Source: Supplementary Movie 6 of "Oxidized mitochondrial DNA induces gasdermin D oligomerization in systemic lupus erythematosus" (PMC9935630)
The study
The authors give mice pristane, an oil that induces a lupus-like disease, and image kidneys of living, anaesthetised animals by two-photon microscopy. They ask what the pore-forming protein gasdermin D (GSDMD) does in neutrophils, using mice that lack its gene (Gsdmd-/-).

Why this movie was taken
It shows the kidney of a pristane-treated Gsdmd-/- mouse; a separate movie shows a pristane-treated wild-type mouse. Three probes were injected intravenously 10 min before imaging: PE anti-Ly6G (red, neutrophils), Sytox Green (green, DNA stain used to follow dying cells and released DNA) and Qtracker 655 (white, blood vessels). Single panel after an opening title card, which says the view concerns the glomerular capillaries. The methods say most recordings were z-stacks of about 20 μm taken every 30 s; the interval for this movie is not stated. A clock is printed at lower right (12:00:22.147 in the last frame); its zero point is not stated. Scale bar 50 μm.

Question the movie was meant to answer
In this mouse, where do the red and green signals appear, do they coincide, and how do they change over time?

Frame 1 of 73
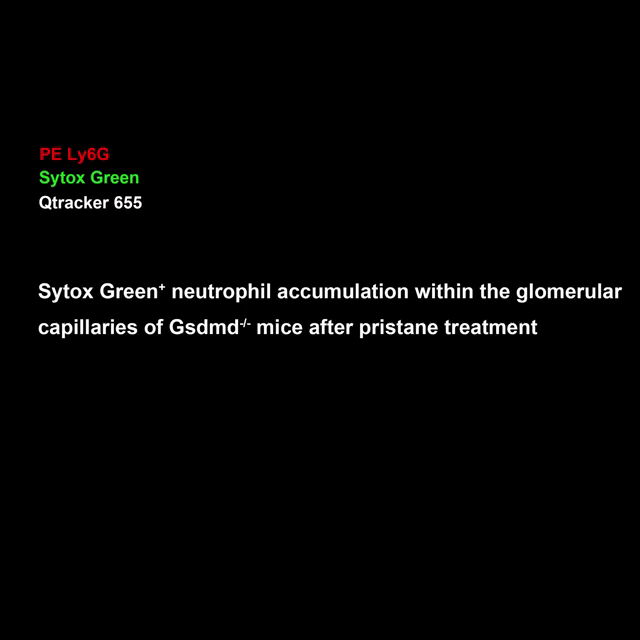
The glomerulus is a knot of capillaries where high blood pressure drives filtrate across fenestrated endothelium, basement membrane and podocytes. In other mouse studies, neutrophils patrol these capillaries even in healthy kidneys, pausing or crawling before they leave, and inflammation lengthens their stay. Pristane provokes interferon, autoantibodies and immune complexes, which probably favour neutrophil arrest and activation here.

Gasdermin D normally stays inactive until proteases, such as inflammatory caspases or neutrophil elastase, cut it and free a fragment that perforates membranes. In neutrophils those pores can release cytokines and, in some settings, help rupture the cell or expel its chromatin as extracellular traps, although how much traps depend on them is disputed. This mouse lacks the protein, so any Sytox Green signal must arise by another route. Sytox cannot cross intact membranes, so it marks leaky cells or exposed DNA; only overlap with Ly6G would tie it to neutrophils, since dying endothelial or tubular cells can also stain. Qtracker outlines perfused lumen.

The kidney's state is not yet visible: this frame is a title card. It states that Sytox-positive neutrophils accumulate in the glomerular capillaries, the authors' claim to test, and how much they accumulate needs comparison with the wild-type movie.

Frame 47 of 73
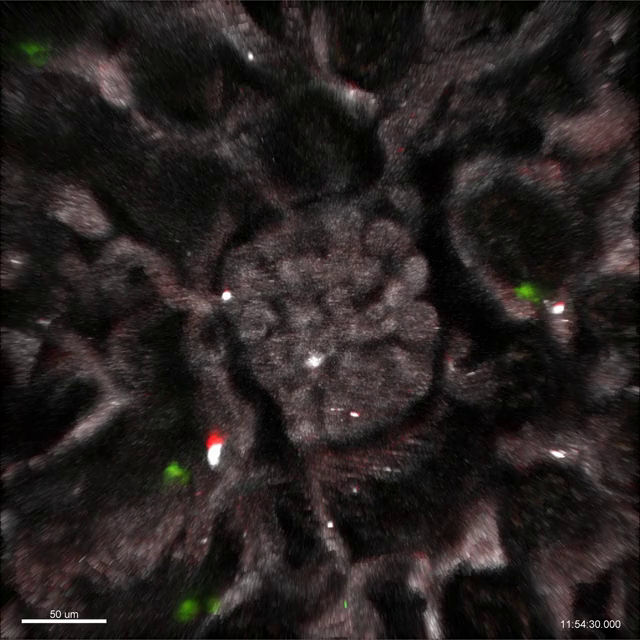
The glomerulus is perfused and structurally intact: Qtracker fills its lobed capillary loops and the surrounding peritubular vessels, while Bowman's space remains a dark rim, so the large vascular probe is not visibly leaking into the filtrate.

Ly6G signal is sparse. The clearest candidate neutrophil lies at the edge of a vessel just outside the tuft, where it could be held against the wall or already outside it, and only a small Ly6G speck lies within the loops. Several Ly6G spots adjoin very bright Qtracker spots, including one where a vessel meets the tuft, perhaps because neutrophils hold or touch probe clumps, though spectral overlap could also contribute.

Sytox marks a few cell-sized patches outside the glomerulus, along or between tubules, and none clearly overlaps Ly6G. These are probably leaky tubular or interstitial cells, though neutrophils that lost surface Ly6G remain possible. At this moment, then, the card's claim of Sytox-positive neutrophils accumulating in the glomerular capillaries is not supported. With only one tissue view so far, neither arrest nor the timing of death can be judged.

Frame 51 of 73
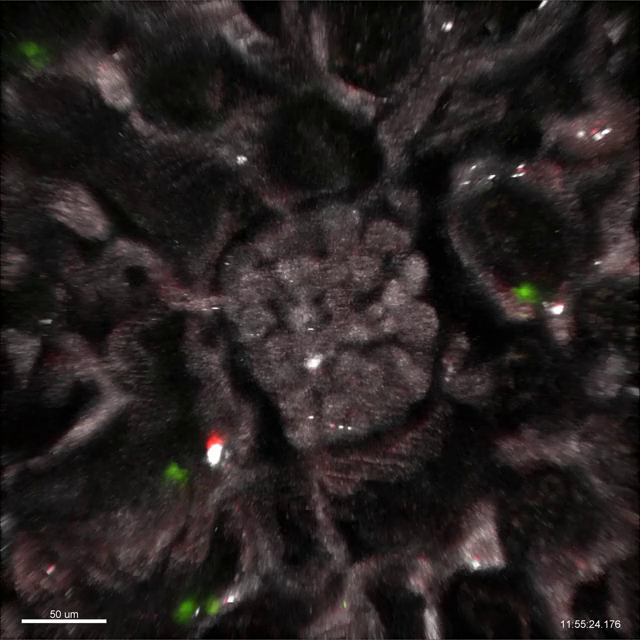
The cell with the strongest Ly6G signal, at the edge of the vessel just outside the tuft, is arrested: over 54 s it moves less than 1 μm, and its Ly6G-rich end keeps the same orientation to the attached Qtracker-bright mass. A neutrophil crawling at several micrometres per minute, as reported in other vessels, would probably have shifted visibly. It gains no Sytox, so nothing suggests its membrane has failed.

Blood keeps flowing around it. Most small Qtracker or Ly6G-tinged specks appear in single frames as dashes, as expected for cells or probe clumps swept along during scanning. The Ly6G speck noted earlier in the loops was probably such a passer-by, since it is gone in the next frame. Where a vessel meets the tuft, a Qtracker-bright body with a Ly6G fringe stays for about 27 s, then smears and leaves: this could be a neutrophil briefly lodged at the glomerulus. Another Qtracker-bright body within the tuft remains but carries no clear Ly6G.

The Sytox patches keep their places with only small changes in brightness, so these cells probably became leaky earlier. None newly overlaps Ly6G, and no Sytox-positive neutrophil accumulates in the tuft.

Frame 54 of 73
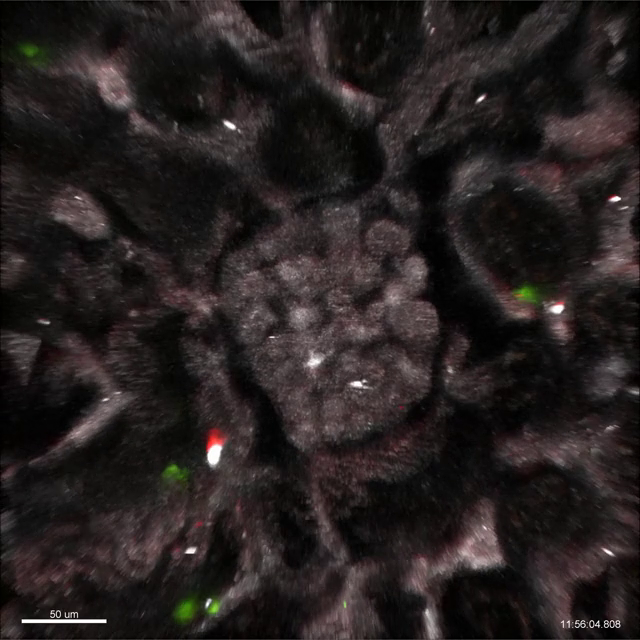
The neutrophil candidate beside the tuft remains firmly arrested, now for about 95 s, with its Ly6G-rich end and attached Qtracker-bright mass in the same orientation and still no Sytox. A second, weaker candidate appears lodged across the tuft: a Qtracker-bright body with a Ly6G fringe holds its place near a Sytox patch, but the two signals stay separate. A short Ly6G dash does lie across the edge of that Sytox patch in the latest frame only, as a body passing over or under the leaky cell would.

Inside the glomerulus, blood flow dominates. Several Ly6G- and Qtracker-bearing bodies appear as streaks in different loops, mostly in one frame each, so they are probably cells or probe-laden clumps in transit. One loop holds such streaks in three successive frames, at slightly different positions and with Ly6G nearly absent by the last; this could be one slowing body or several passers-by. The fixed Qtracker body in the tuft still lacks clear Ly6G.

The Sytox-positive cells outside the tuft keep their places. The smaller of a neighbouring pair, next to a peritubular vessel, gains a Qtracker-bright spot without Ly6G that stays for at least 27 s, perhaps probe caught by the leaky cell or lodged against it. Neutrophils may therefore pass through the glomerular capillaries, but none visibly dies or accumulates there.

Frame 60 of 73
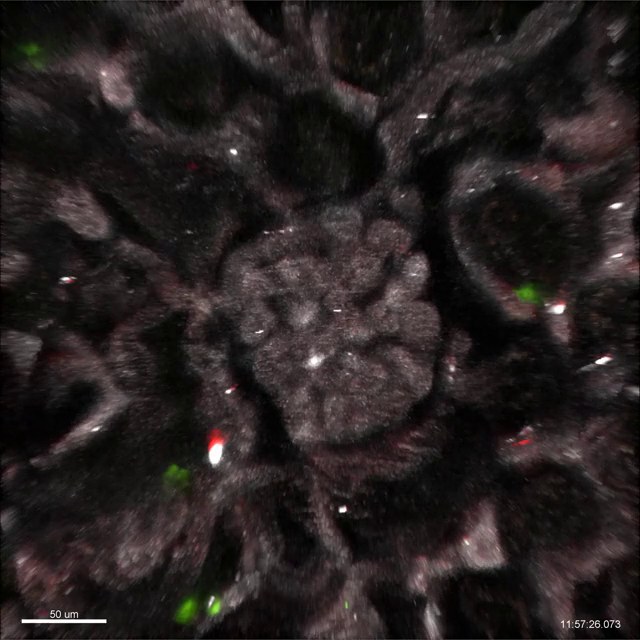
The main neutrophil candidate beside the tuft has now stayed arrested for about three minutes, with no crawling, turning or Sytox entry. Such firm holding probably reflects integrin adhesion (in inflamed glomeruli, neutrophil retention depends mainly on the integrin Mac-1; PMC10909409), although a cell wedged against its Qtracker-bright mass would look similar. Blood keeps moving nearby: a beaded Qtracker streak traces an adjacent vessel in one frame and is gone in the next, as expected for material carried along during scanning.

Within the glomerulus, a Ly6G-tinged streak appears beside the fixed Qtracker body, and about 14 s later several bodies appear in loops toward one edge. None clearly stays, so transit or very brief contact is likelier than accumulation. The fixed body itself still gains no Ly6G.

The Sytox-positive cells stay put, but the neighbouring pair slowly brightens, the smaller cell most, while the others fade slightly. Rising permeability of the pair or a gradual change of focal depth could explain this. The smaller cell keeps its Qtracker-bright spot, now for nearly two minutes, without Ly6G. An intact neutrophil membrane fits GSDMD loss, but this movie alone cannot show that GSDMD loss caused it.

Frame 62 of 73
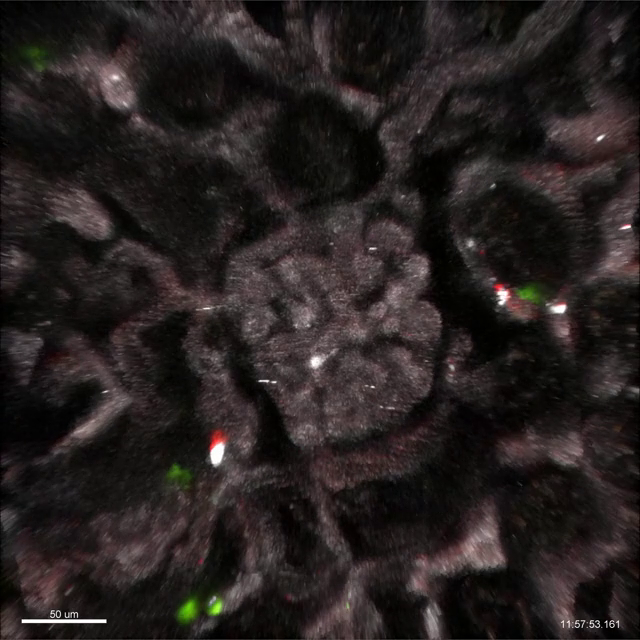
A new neutrophil candidate appears in a peritubular vessel across from the tuft, beside an existing Sytox-positive cell. Only faint Ly6G streaks mark the spot at first; about 14 s later it holds a compact, jagged body with Ly6G and bright Qtracker. The ragged outline suggests it shifted during scanning, perhaps rolling or jostled by flow before firm arrest, though it could simply be passing. Signals from the leaky cell could attract neutrophils, but one arrival cannot show that. Ly6G and Sytox abut without clear overlap, and the Sytox patch was there first, so it does not mark this arrival's death.

The weaker candidate on the patch's other side remains lodged, and the main one has now held for about 3.4 min without Sytox. Within the glomerulus, a Ly6G-tinged body at the tuft edge is gone by the next frame, while the fixed Qtracker body stays without clear Ly6G. New retention, if it lasts, is therefore outside the glomerular capillaries.

The Sytox-positive pair brightens in a step as the whole field shifts slightly, which favours a change in focal depth over sudden membrane failure.

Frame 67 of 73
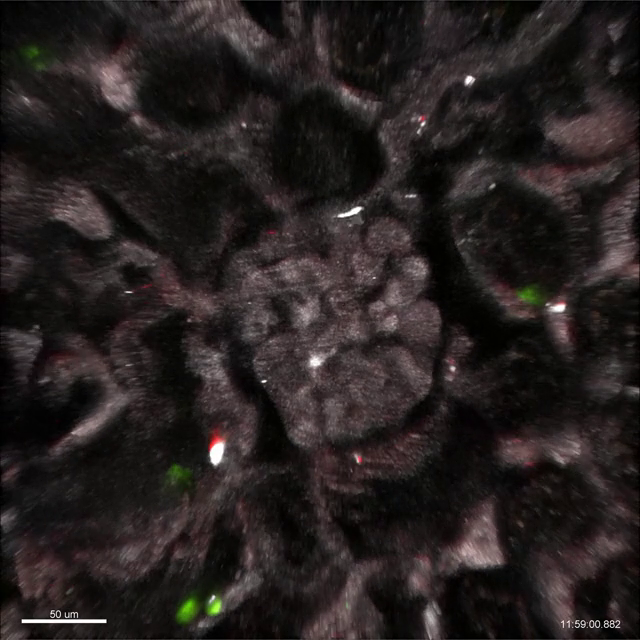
The neutrophil candidate that had just reached the Sytox-positive cell fails to arrest. It holds its place for at least 14 s, still ragged as if jostled by flow, then is gone one frame later (about 14 s). Its retention was therefore brief, probably weak tethering or a temporary hold-up in a narrow capillary, and it left without visible Sytox entry. The Sytox patch keeps its place and shape, so a nearby leaky cell was not enough to keep this visitor.

The main candidate, by contrast, has now held for about 4.5 min without Sytox, and the weaker one also stays. The main one's visible Ly6G cap shrinks by about a quarter within two frames while its Qtracker mass does not, so the cell may have tilted or shifted in depth; marker loss cannot be excluded. A small, faintly Ly6G-tinged body just outside the tuft holds its place throughout too, though it is too small to call a neutrophil.

Elsewhere, Ly6G-bearing bodies appear in peritubular vessels for single frames, consistent with transit. The tuft gains no lasting Ly6G and no Sytox; an elongated Qtracker body now at its edge has no clear Ly6G and is probably passing.

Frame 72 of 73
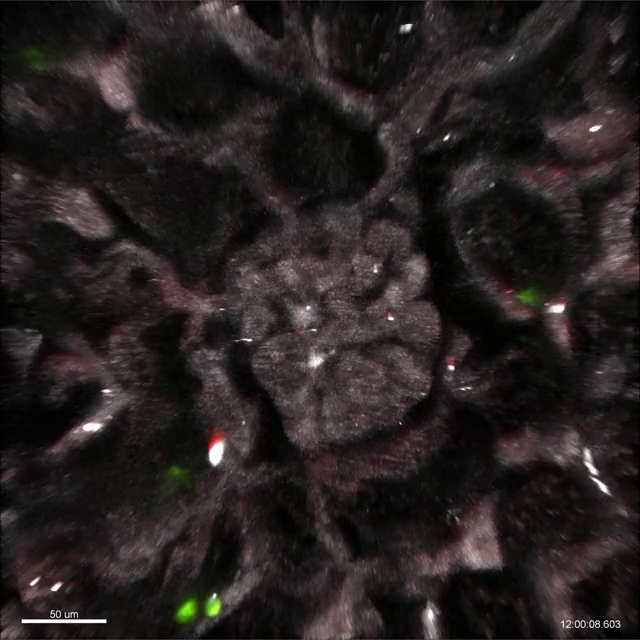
Blood keeps delivering Ly6G-bearing bodies to the glomerulus, but almost none stay. One in a nearby vessel, a few at the tuft's margin and a thin streak at its opposite edge each appear in a single frame, as expected for transit. A compact Ly6G-tinged body has just appeared in a loop, too recently to call arrested. One tiny Qtracker speck elsewhere in the tuft holds its place for about 40 s, but without clear Ly6G, so it may be lodged probe.

The main candidate beside the tuft has now held for about 5.6 min without Sytox, and the weaker one also persists. The small body just outside the tuft becomes sharper, with brighter Qtracker and a clearer Ly6G fringe, and keeps this look for at least 54 s; more material may have joined it, or it may have come into focus. If the held bodies are neutrophils, stable arrest does not require GSDMD and need not lead quickly to membrane failure. In other work, trap release can take hours, so later death remains possible.

The Sytox-positive cells stay outside the tuft; the neighbouring pair keeps brightening while the patch beside the weaker candidate fades. A brief Ly6G dash passes beside that patch without overlapping it.

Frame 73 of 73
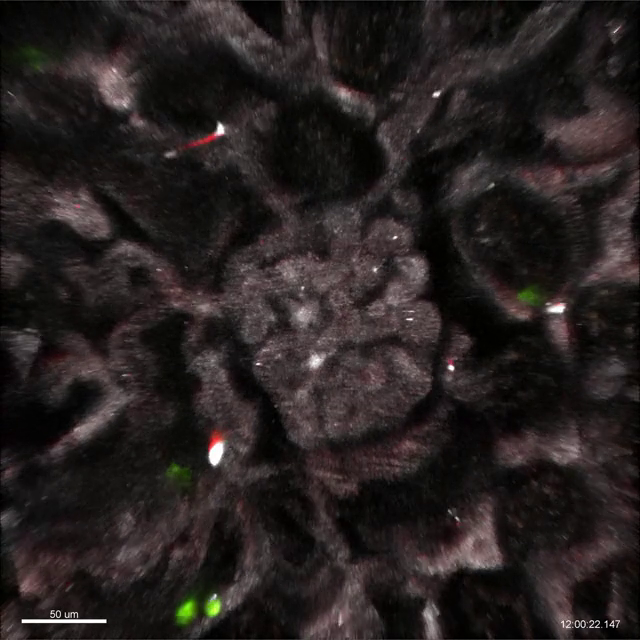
A neutrophil candidate enters view in or beside a peritubular vessel away from the tuft, as a Ly6G strand about 25 μm long with Qtracker-bright material at both ends, close to 40 μm in all. That is much longer than a neutrophil is wide, so it is probably a cell with attached probe smeared by flow during scanning, or several bodies in single file. A neutrophil squeezed through a narrow capillary is possible. Without Sytox, its threadlike shape is no evidence of an extracellular trap.

In the glomerulus, the compact Ly6G-tinged body has left its position within about 14 s, supporting transit or brief contact. The tiny Qtracker speck and the fixed Qtracker body remain, without clear Ly6G.

The main candidate ends the movie after about 5.9 min of arrest, still Sytox-free. The Sytox-positive cells end where they began, outside the tuft, but the neighbouring pair is now about two and three times as bright as at the start and the other three have roughly halved. Such opposite trends point to slow focal drift at least as much as to new permeability. Apart from one dash crossing a patch in a single earlier frame, Ly6G and Sytox have not clearly coincided. Low neutrophil death would fit GSDMD loss, but testing that needs the wild-type comparison.

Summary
Glomerular capillaries filter blood under pressure. In other studies, neutrophils pause there for about 3.5 min even without disease and stay longer in inflammation (PMC10909409). GSDMD pores can rupture neutrophils or assist trap release; this mouse lacks them, so any Sytox entry needs another route.

The tissue record runs from 11:54:30 to 12:00:22 (27 frames, 13.5 s apart, after the title card). The tuft stays perfused and Bowman's space free of visible Qtracker. Ly6G-bearing bodies cross the loops mostly in single frames; one with a Ly6G fringe lodges for about 27 s where a vessel meets the tuft, then leaves. Retention is clearer outside: one neutrophil candidate at a vessel edge beside the tuft holds for the whole 5.9 min without Sytox, a weaker one persists across the tuft, and a third is present at 11:57:53 and 11:58:07 but gone by 11:58:20. Five Sytox-positive bodies lie outside the tuft and keep their places. Two neighbours brighten about two- and threefold while the other three roughly halve; the opposite trends suggest slow focal drift, though rising permeability in the pair remains possible.

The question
Largely answered for this field. Ly6G lies mainly in or beside vessels outside the glomerulus, with brief passages through the tuft; Sytox lies along or between tubules, and none is detectable in the tuft in any tissue frame. The two signals sometimes adjoin, but overlap clearly only once, where a Ly6G dash crosses the edge of a Sytox patch in one frame (54), probably a body passing over it. The red share of signal is similar in all five Sytox bodies, as expected for a fixed spectral contribution and not for Ly6G on particular cells. Ly6G changes mostly through transit, with a few bodies held (frames 47–73). The title card's Sytox-positive neutrophils in glomerular capillaries are therefore not seen here.

The pristane-treated wild-type movie shows more Sytox bodies, about 14–16 in a field less than a third of this area, including a bright one at the glomerulus. They carry a broadly similar red tint whether bright or dim, so the tint alone does not prove Ly6G. The difference fits less cell death without GSDMD, but one field each, at different magnification and display, cannot establish it; counts across mice are needed.

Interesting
1. The arrested body beside the tuft shows Ly6G at one end and Qtracker at the other (frames 47–73). It could be a polarised neutrophil holding probe, or a cell stuck to a clump. Yet most compact bodies, still or passing, show Ly6G on the same side, often offset by about 3 μm, so channel misalignment may contribute; the main body's wider cap may exceed this. Low confidence in polarity. Test with multicolour beads, single-probe controls, a second neutrophil reporter and integrin blockade.

2. The brightening Sytox pair lies beside a peritubular vessel, and the smaller member carries a Qtracker spot from frame 52 onward. These could be tubular, interstitial or endothelial cells dying without GSDMD, or neutrophils that lost Ly6G. The spot's persistence is clear, the cause of brightening is not. Test with full z-stacks, lineage reporters and staining for cleaved caspase-3, phospho-MLKL and citrullinated histone.

3. A Qtracker body stays fixed in the tuft without clear Ly6G (frames 47–73). It could be a small plug, a platelet aggregate or probe taken up by a resident phagocyte. Persistence is clear, identity unknown. Test with platelet and macrophage labels, plus a probe-only control mouse.

